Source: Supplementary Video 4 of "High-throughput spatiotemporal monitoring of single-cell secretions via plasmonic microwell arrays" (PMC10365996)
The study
The authors place single cells in microwells on a gold nanohole sensor and use changes in transmitted near-infrared light to follow, without labels, molecules that bind the surface around each cell.

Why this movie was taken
It is one of several example mouse hybridoma cells (anti-CD45.1, no secretion inhibitor described for this example). The surface carries protein A/G, which captures IgG. This is a computed map, not a direct picture of the cell: colour is the absolute change in pixel intensity from the first image, after smoothing and background correction with an empty reference well (colour bar 0, dark blue, to 3000, dark red; presumably camera units). Positions occupied by the cell are masked out. The dotted circle is probably the microwell border (wells are 200 µm wide), but it is not labelled. Single panel; the printed clock runs 0 to 500 min, about 10 min per frame. No scale bar.

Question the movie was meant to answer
How is the IgG-binding signal around this cell distributed in space and time?

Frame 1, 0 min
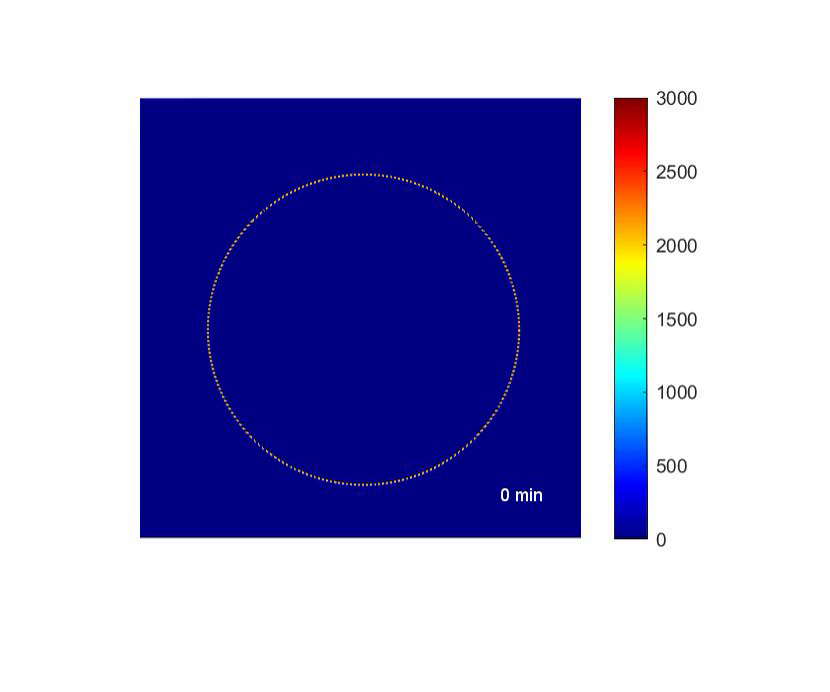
The system is one mouse hybridoma cell, an antibody-producing B cell fused to a myeloma cell, alone in what is probably its microwell (the dotted circle). Hybridomas generally assemble IgG heavy and light chains in an extensive endoplasmic reticulum, glycosylate them through the Golgi and export them continuously in small vesicles, with no need for a trigger. Here the product should be anti-CD45.1. Once released, IgG diffuses through the medium in seconds to minutes across a well this size, and protein A/G on the gold holds molecules that reach it by their Fc region. Bound protein raises the refractive index within a few hundred nanometres of the surface and changes near-infrared transmission, so the map should approximate accumulated capture rather than the instantaneous secretion rate. The experiment asks whether capture builds up as a halo near the cell, to one side, or evenly across the well.

At 0 min the map is zero everywhere, inside and outside the circle, because this image is its own reference. That does not show that the cell is silent: IgG captured earlier would be subtracted away. The cell cannot be made out either, so its position and any polarity of release remain unknown.

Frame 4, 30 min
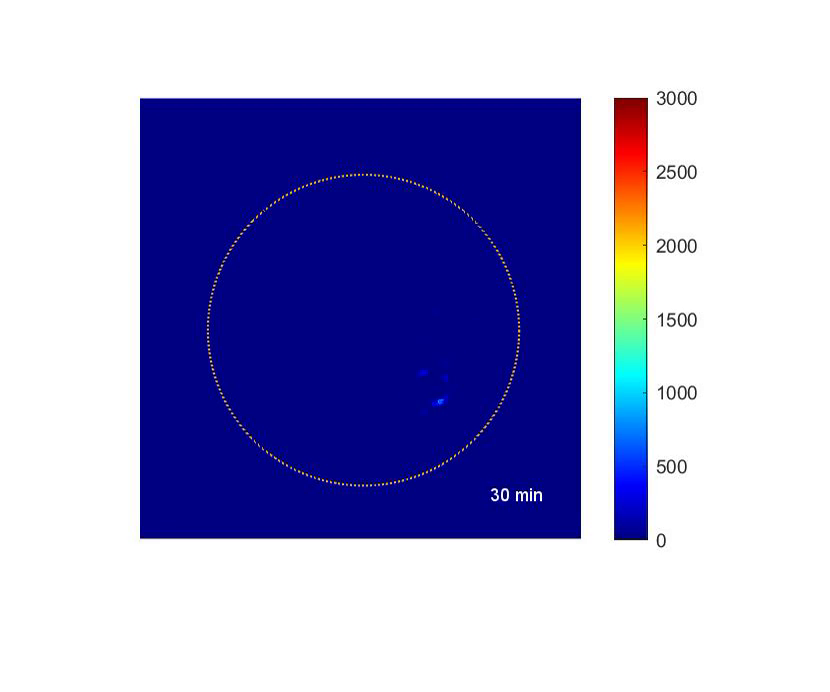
The cell is probably reshaping its edge over the sensor, while IgG capture has not yet built up detectably. Weak spots now ring a patch roughly 20 µm across (if the circle is the 200 µm well), a little over halfway from the well's centre to its border. This gives a likely position for the cell: the study's bright-field movie, apparently of this same well, shows a single cell about 17 µm wide there.

The spots do not behave like steadily bound antibody. The strongest one, on the side nearer the border, was present at 10 min, gone at 20 and back at 30, while others appeared on the opposite side. Mouse monoclonal IgG can leave protein A domains more readily than rabbit IgG (PMC3179157), but full loss and return in 20 min is hard to get from binding alone. Small cell movements or ruffling membrane slipping past the mask explain it better, since cell material also changes transmission and the absolute value hides the sign. A mask that follows the cell could also hide bound IgG, so disappearance does not exclude brief capture. The rest of the well stays near zero, so any IgG released so far is below what this scale shows, and polarity cannot be judged.

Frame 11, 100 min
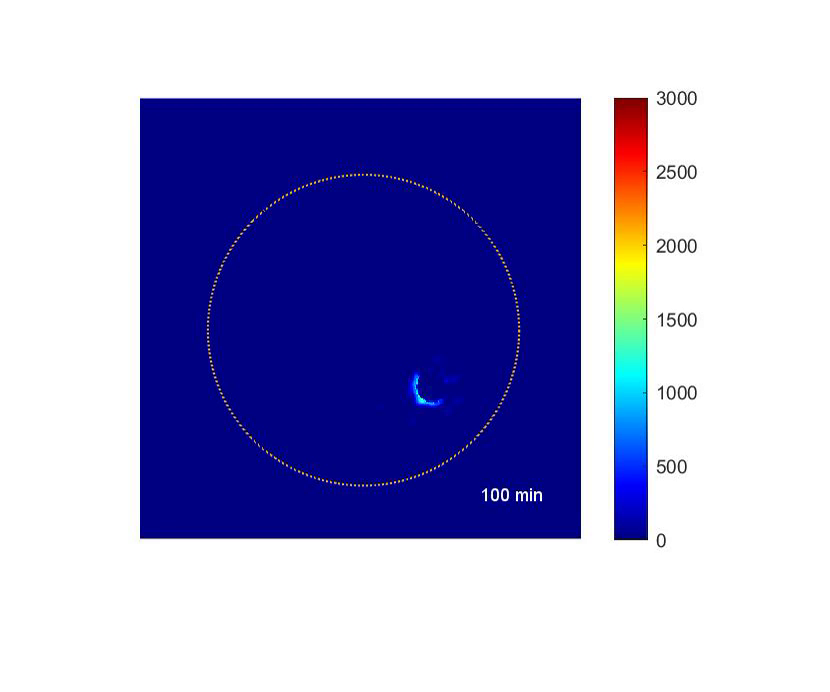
The hybridoma's surroundings now carry a continuous crescent of signal along one edge, which could include the first IgG captured close to the cell, but cell movement explains much of what happened. By 100 min it covers nearly half the cell outline, from the side facing the well centre round one flank, reaching roughly 1,200–1,300 on the scale and fading within a few micrometres.

The crescent did not build steadily. Signal sat on this flank at 40 min, was a weak arc on one edge at 60, appeared on the opposite edge at 80 and returned by 90. In the bright-field movie, apparently of the same cell, the cell body leans by only about 0.5–1 µm, and the arc appears on the side it leans toward: one way at 80 min, the other at 90 and 100. An advancing edge that changes the light just beyond its mask fits this better than a retreating edge that exposes surface it covered in the reference image.

Away from the cell the surface stays near zero, so any detectable capture is local. Polarized secretion would require the crescent to persist and grow whichever way the cell leans.

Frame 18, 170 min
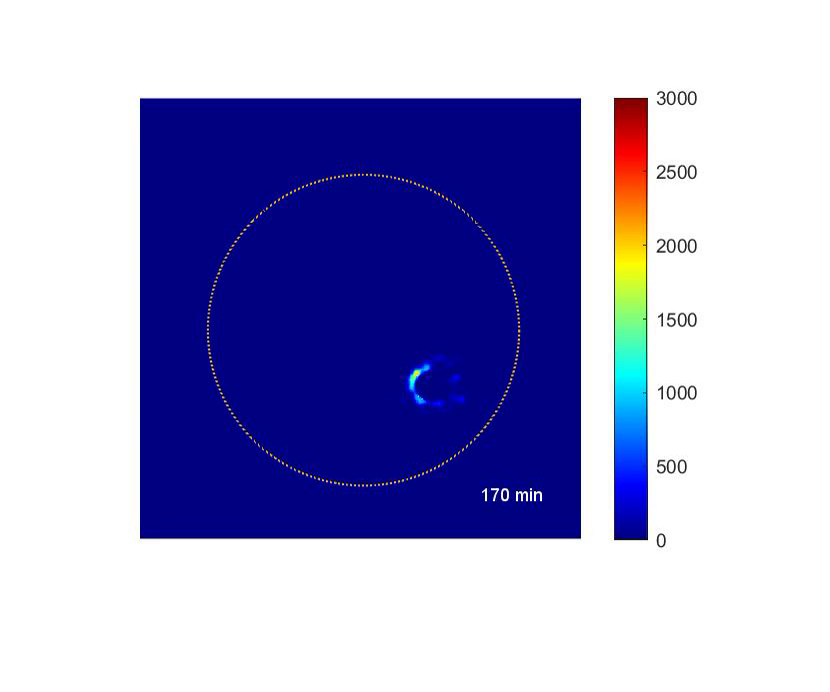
The hybridoma's edge movements still dominate the map, and they can briefly drive it almost to the top of the scale. The crescent moved to the adjacent flank at 120 min. At 130 a compact spot of nearly 3,000, covering about 20 µm² above 1,500, appeared on the border-facing side and was down to about 1,000 at 140, with only a faint arc at 150. In the bright-field movie, apparently of the same cell, the body shifts about 0.8 µm toward the border and becomes pointed there at 130, then rounds up again. A protrusion slipping past the mask therefore explains the spot better than a burst of IgG, most of which should not vanish within 10 min.

By 160 min the signal had jumped to about 2,000–2,300 on the centre-facing side, then eased to about 1,700 at 170. The cell had leaned about 1.4 µm toward the well centre at 160 and partly returned at 170, so this rise also follows the edge. IgG trapped under the rim could contribute; this is a guess.

The far side has only faint patches and the rest of the well is near zero. Polarized secretion remains unproven, though two successive strong frames make the bias worth following.

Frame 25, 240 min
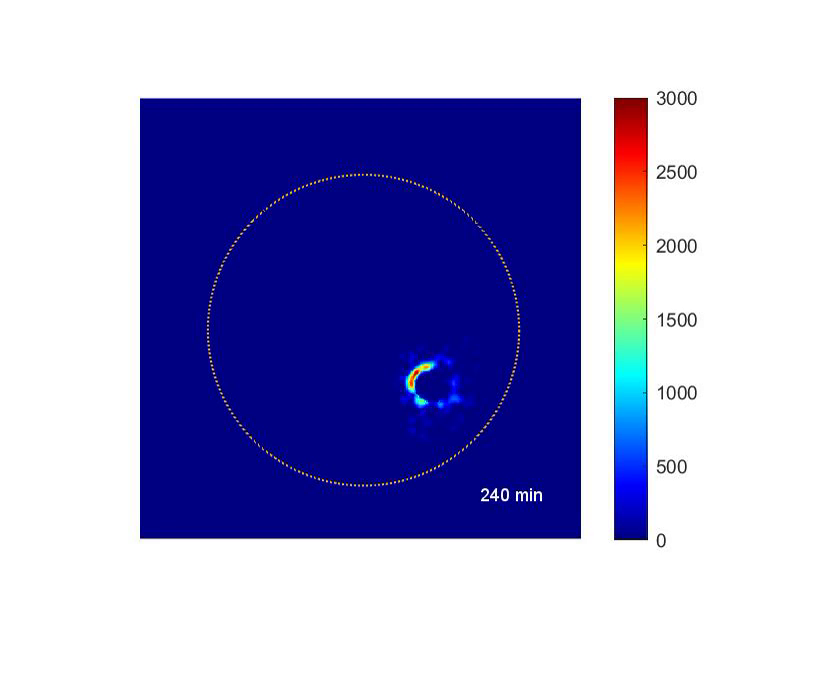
The hybridoma now keeps its strongest signal on one side, so local IgG capture is more plausible than before, though cell movement is clearly superimposed. The centre-facing crescent stayed in place throughout this interval, but it fell to about 1,000 at 180 min, recovered at 190 and dipped again at 200. It then jumped in a single step to about 2,500 at 210 and stayed roughly there through 240. In the bright-field movie, apparently of the same cell, the body sits about 1.2–1.4 µm toward the well centre at 190 and 210 min but only about 0.5 µm at 180 and 200, so the dips and the step follow the cell's lean. From 210 the lean persists, which may be why the crescent does too; it cannot be credited to bound antibody alone.

Weaker signal now rings almost the whole cell, and very faint patches reach perhaps 10–20 µm beyond it at 240 min. The zone about 5–12 µm outside the rim, too far for a 1 µm lean to reach, has risen clearly since 200 min, a better candidate for captured IgG.

Free IgG would diffuse that far in seconds, so so steep a crescent, where it is antibody, suggests molecules caught almost where they emerge. The bias could reflect polarized release, but a leaning or tilted cell would give it too.

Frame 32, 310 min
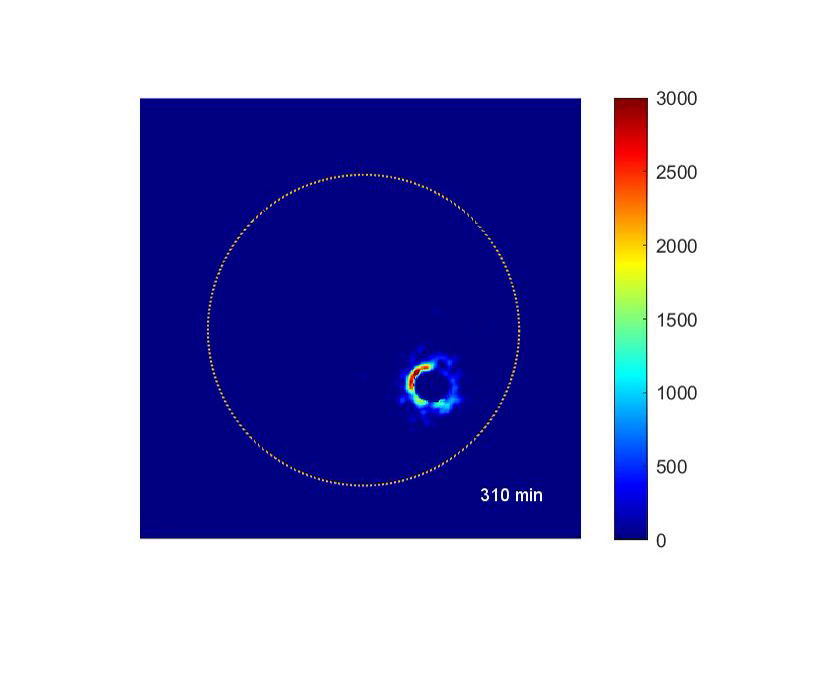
The hybridoma is enlarging over the sensor while a ring of signal thickens around it, as expected if IgG leaves around much of its outline and protein A/G catches it within micrometres. The centre-facing crescent held its position, rose from about 2,500 to the top of the scale by about 270 min, was widest at 290, then eased slightly. Meanwhile the weaker sides filled in, most clearly the border-facing side, which nearly doubled to about 1,000 by 310 min. The crescent's easing might mean local binding sites are filling, but the scale's ceiling could also hide further growth.

The farthest patches I called a possible halo at 240 min had mostly gone by 250, so they were probably noise. The fringe about 5–12 µm outside the rim dipped at 250 but then grew to about 1.6 times its 240 min level. This slower build-up supports capture more than the rim does.

In the bright-field movie, apparently of the same cell, the projected body grew by about 14%, from roughly 17.7 to 18.9 µm across, through spreading or swelling. An advancing edge all round could therefore add to the ring itself, but an increase of about 0.6 µm in radius is too small to create the fringe. The one-sided bias persists, but its cause remains open.

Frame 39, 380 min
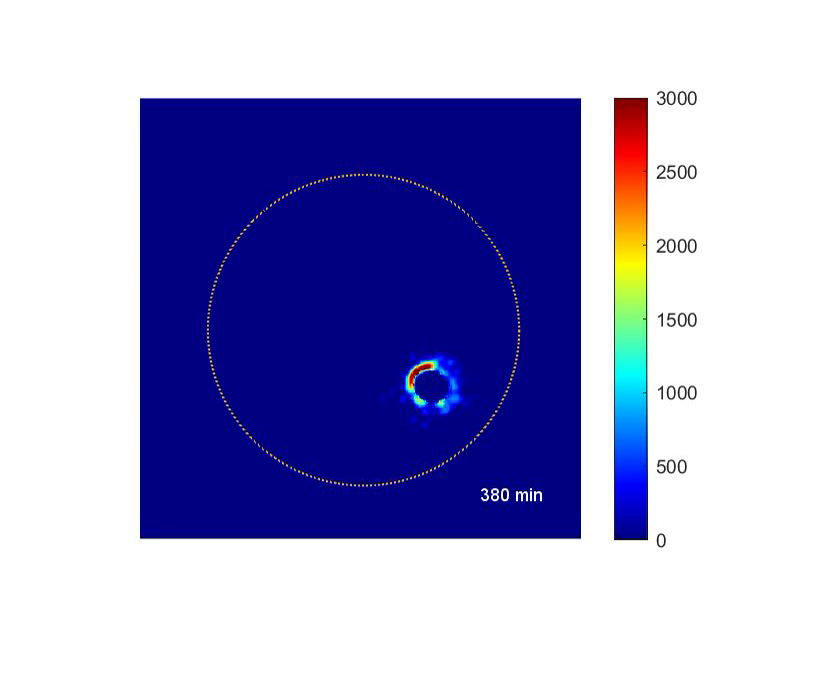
The hybridoma's centre-facing crescent now lies at the scale's ceiling and lengthens round the adjacent flank, consistent with continued IgG capture there, but the map as a whole does not grow steadily. The crescent returned to the top of the scale by 320–340 min and stayed there through 380, while the adjacent flank roughly doubled to about 2,000 by 350. With the peak clipped, neither further growth nor filling of binding sites can be read there.

Outside the rim, where nothing is clipped, the fringe rose by over a third to 340 min and then fell back by 370–380 to near its 310 level. Steady accumulation would not do this, so either some IgG left the surface or the correction varies between frames; the latter is more likely because several sides fell together.

The border-facing side stayed roughly at 700–1,300. The crescent-side fringe was about 1.7 times the border-side fringe at 380, so the bias is not confined to the clipped rim. Polarized release, a fixed tilt or a narrow gap under that rim would all favour capture there. A gap opened in the ring on the border-ward flank by 380 min, probably because the cell or its mask shifted over bound IgG. Fainter patches spread outward around 340 but had mostly gone by 370, so a far-reaching halo is still unsupported.

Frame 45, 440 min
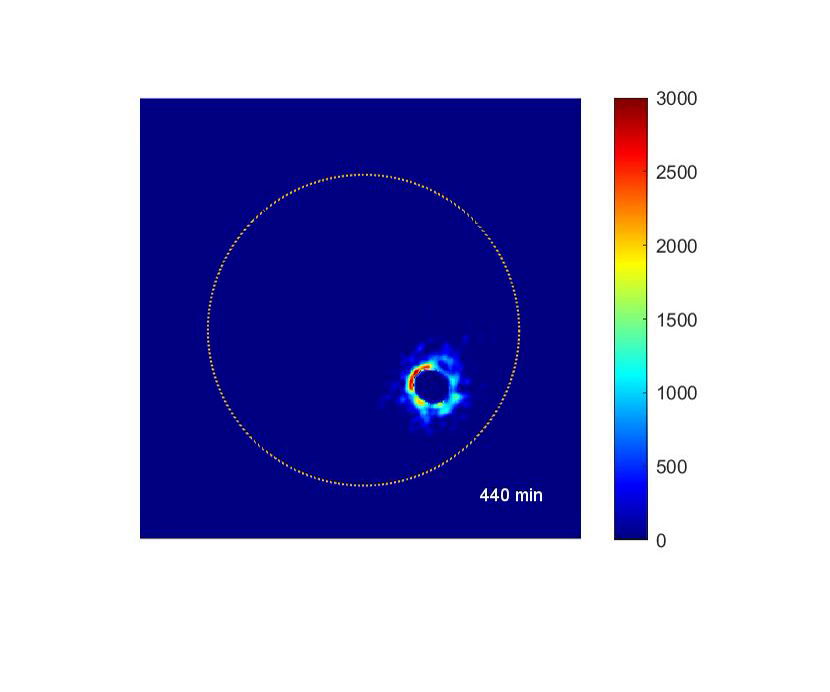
The hybridoma is now surrounded more evenly, probably because IgG capture continues around its rim while the cell changes its contact with the strongest deposit. The centre-facing crescent stayed at the top of the scale through 400 min. At 410 every side of the ring dimmed, by roughly 20–45%, most on the centre-facing side. A loss shared by all sides and mostly reversed at 420 is unlikely to be antibody leaving; a frame-wide change in focus or background correction is more likely. On top of it, the bright-field movie, apparently of the same cell, shows a thicker dark cell edge facing the crescent at 410, which could lower the signal there.

After 420 the two sides differ. The crescent recovered only to about 2,700–2,800 and its adjacent flank fell to about 1,400, while the border-facing side gained and the gap in the ring closed. In the bright-field movie the cell's lean toward the well centre shrank from about 0.7 µm at 400 to 0.2 µm at 440, so part of this exchange follows the cell.

The fringe about 5–12 µm outside the rim is at its highest so far at 440 and is now equally strong on the two halves. Captured IgG thus looks nearly even around the cell beyond its rim, which weakens the case for polarized release. Most of the well stays near zero.

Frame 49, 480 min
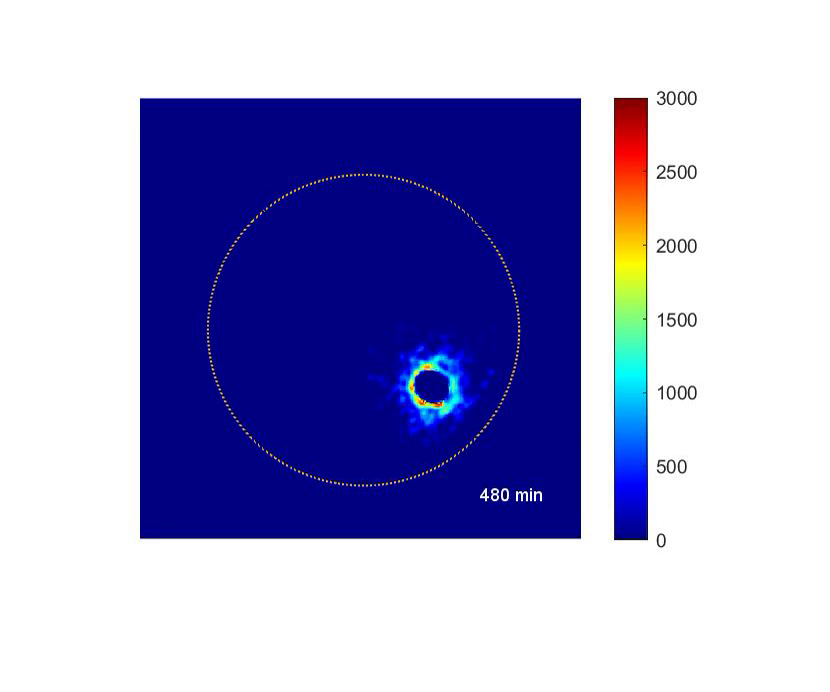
The hybridoma has changed shape abruptly over its own antibody deposit, and the map changes with it. Up to 470 min the pattern barely changed: the crescent stayed near 2,600–2,800, apart from a dip at 460 that recovered within 10 min, as movement of the edge would allow but loss of captured IgG would not. By 480 the crescent had broken into spots of about 1,700–2,200, while the side nearly opposite, toward the border, jumped to almost 3,000 right at the mask's edge.

The bright-field movie, apparently of the same cell, shows a dark lobe pushed out on the crescent side at 480, which was not there at 470. The masked area hardly moved there, so the lobe's own optical effect on the deposit beneath it probably dims the crescent. A sudden switch in release site would not remove the old deposit. The spot toward the border may be the cell's opposite edge reshaping or IgG newly exposed; the map cannot separate them.

Signal 5–12 µm outside the rim rose by about 60% in this one frame, and faint patches now reach about 25 µm out. Continued capture would add a halo gradually, so this spread needs to persist before it counts.

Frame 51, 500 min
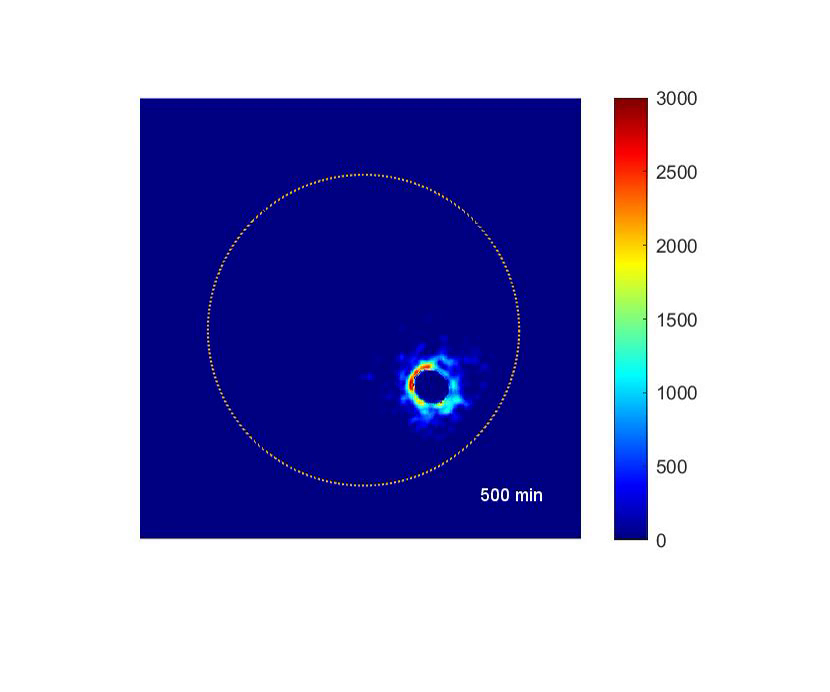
The hybridoma's rim signal is again strongest on the centre-facing side, which supports my view that the 480 min exchange came from a change in cell shape rather than a new release site. The crescent rejoined and recovered to about 2,700 by 490 min, and in the bright-field movie, apparently of the same cell, the dark lobe has gone by 500. The spot toward the border was still bright at 490, then fell to about 1,500–1,700 by 500, faster than much bound IgG would be expected to leave.

The farthest patches of 480 min mostly faded by 490, and others appeared elsewhere by 500. Nearer in, more remained: the fringe about 5–12 µm outside the rim ended above its level before 480 and equally strong on the centre-facing and border-facing halves. The map thus ends as a steep, lopsided rim inside a weak, nearly even fringe, and near zero over most of the well. This fits accumulated secretion caught close to the cell, with escaping IgG probably too diluted to detect. The even fringe gives no support to strongly polarized release; cell lean, tilt or uneven contact could produce the rim's bias.

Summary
A hybridoma generally exports IgG continuously through its secretory pathway, and protein A/G retains molecules that reach the sensor, so the map should approximate accumulated capture. Through about 150 min, weak crescents appeared, vanished and switched sides (about 1,200 at 100 min), and a one-frame spot reached nearly 3,000 on the border-facing side at 130. In the study's bright-field movie, apparently of the same cell, these signals lie on the side toward which the cell leans by 1 µm or less, so they mostly report cell shape. From 160 min the centre-facing side dominated while the cell leaned that way. Its crescent dipped at 180 and 200 as the cell leaned back, jumped to about 2,500 at 210 and reached the scale's ceiling at about 270–290 and again at 320–400 min. Meanwhile the cell widened from about 17 to 19 µm, a nearly complete ring formed, and a fringe 5–12 µm outside the rim grew, which fits captured IgG. The whole ring dimmed at 410 and mostly recovered, after which the weaker sides filled in. At 480 the crescent broke up as a lobe pushed out over it, and the nearly opposite edge brightened; the crescent recovered by 490. By 500 min a steep, lopsided rim sat inside a weak, even fringe.

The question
Partly answered. The signal is local: it rings the cell, is strongest at the centre-facing rim, falls steeply within about 10 µm, and leaves most of the well near zero (310, 440 and 500 min). In time, the rim is unstable to about 150 min, then grows and fluctuates. The fringe, too far out for the small edge movements to reach directly, is the better measure of capture: it is faint by 110–140 min, rises clearly from about 200 to 340 min and, with frame-to-frame swings, is highest after 480. It favoured the centre-facing side until about 380 min but was even by 440. The study's map of a non-secreting cell never exceeded about 700 and left at most about 20 µm² of signal over 220 min, which supports secretion here; however, that cell moved less, so it does not control for movement at the rim. Signal under the mask and above 3,000 is unreadable, and the absolute value hides the sign.

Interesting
First, the rim's centre-facing bias lasts for hours but follows the cell's lean, and the outer fringe ends even. Lean or contact therefore seems a likelier cause than polarized release, though a polarized source under that rim is not excluded. The bias points elsewhere in the study's two other hybridoma maps that were compared, so it is not a shared optical tilt. Imaging the Golgi and cell contact alongside the sensor, with and without a secretion inhibitor, would help.

Second, a low-signal pocket about 5 µm across, partly enclosed by signal, sits just outside the ring next to the crescent in most late frames. The bright-field movie shows no obvious bleb there. It may be a patch of sensor that captures poorly, or a place where positive and negative changes cancel. Its recurrence is fairly clear; its identity is a guess. Signed maps and a calibration with added IgG would test it.

Third, the weaker flanks and fringe gained signal after the crescent stopped rising visibly. Local sites may be filling, so IgG travels farther before capture; in a later study with the same kind of sensor, secreted IgM first occupied sites within about 10 µm of the cell and later reached about 30 µm (PMC12021086). Movement could explain part of the flank gain here. Confidence is moderate to low. Varying protein A/G density and extending the scale would test saturation.

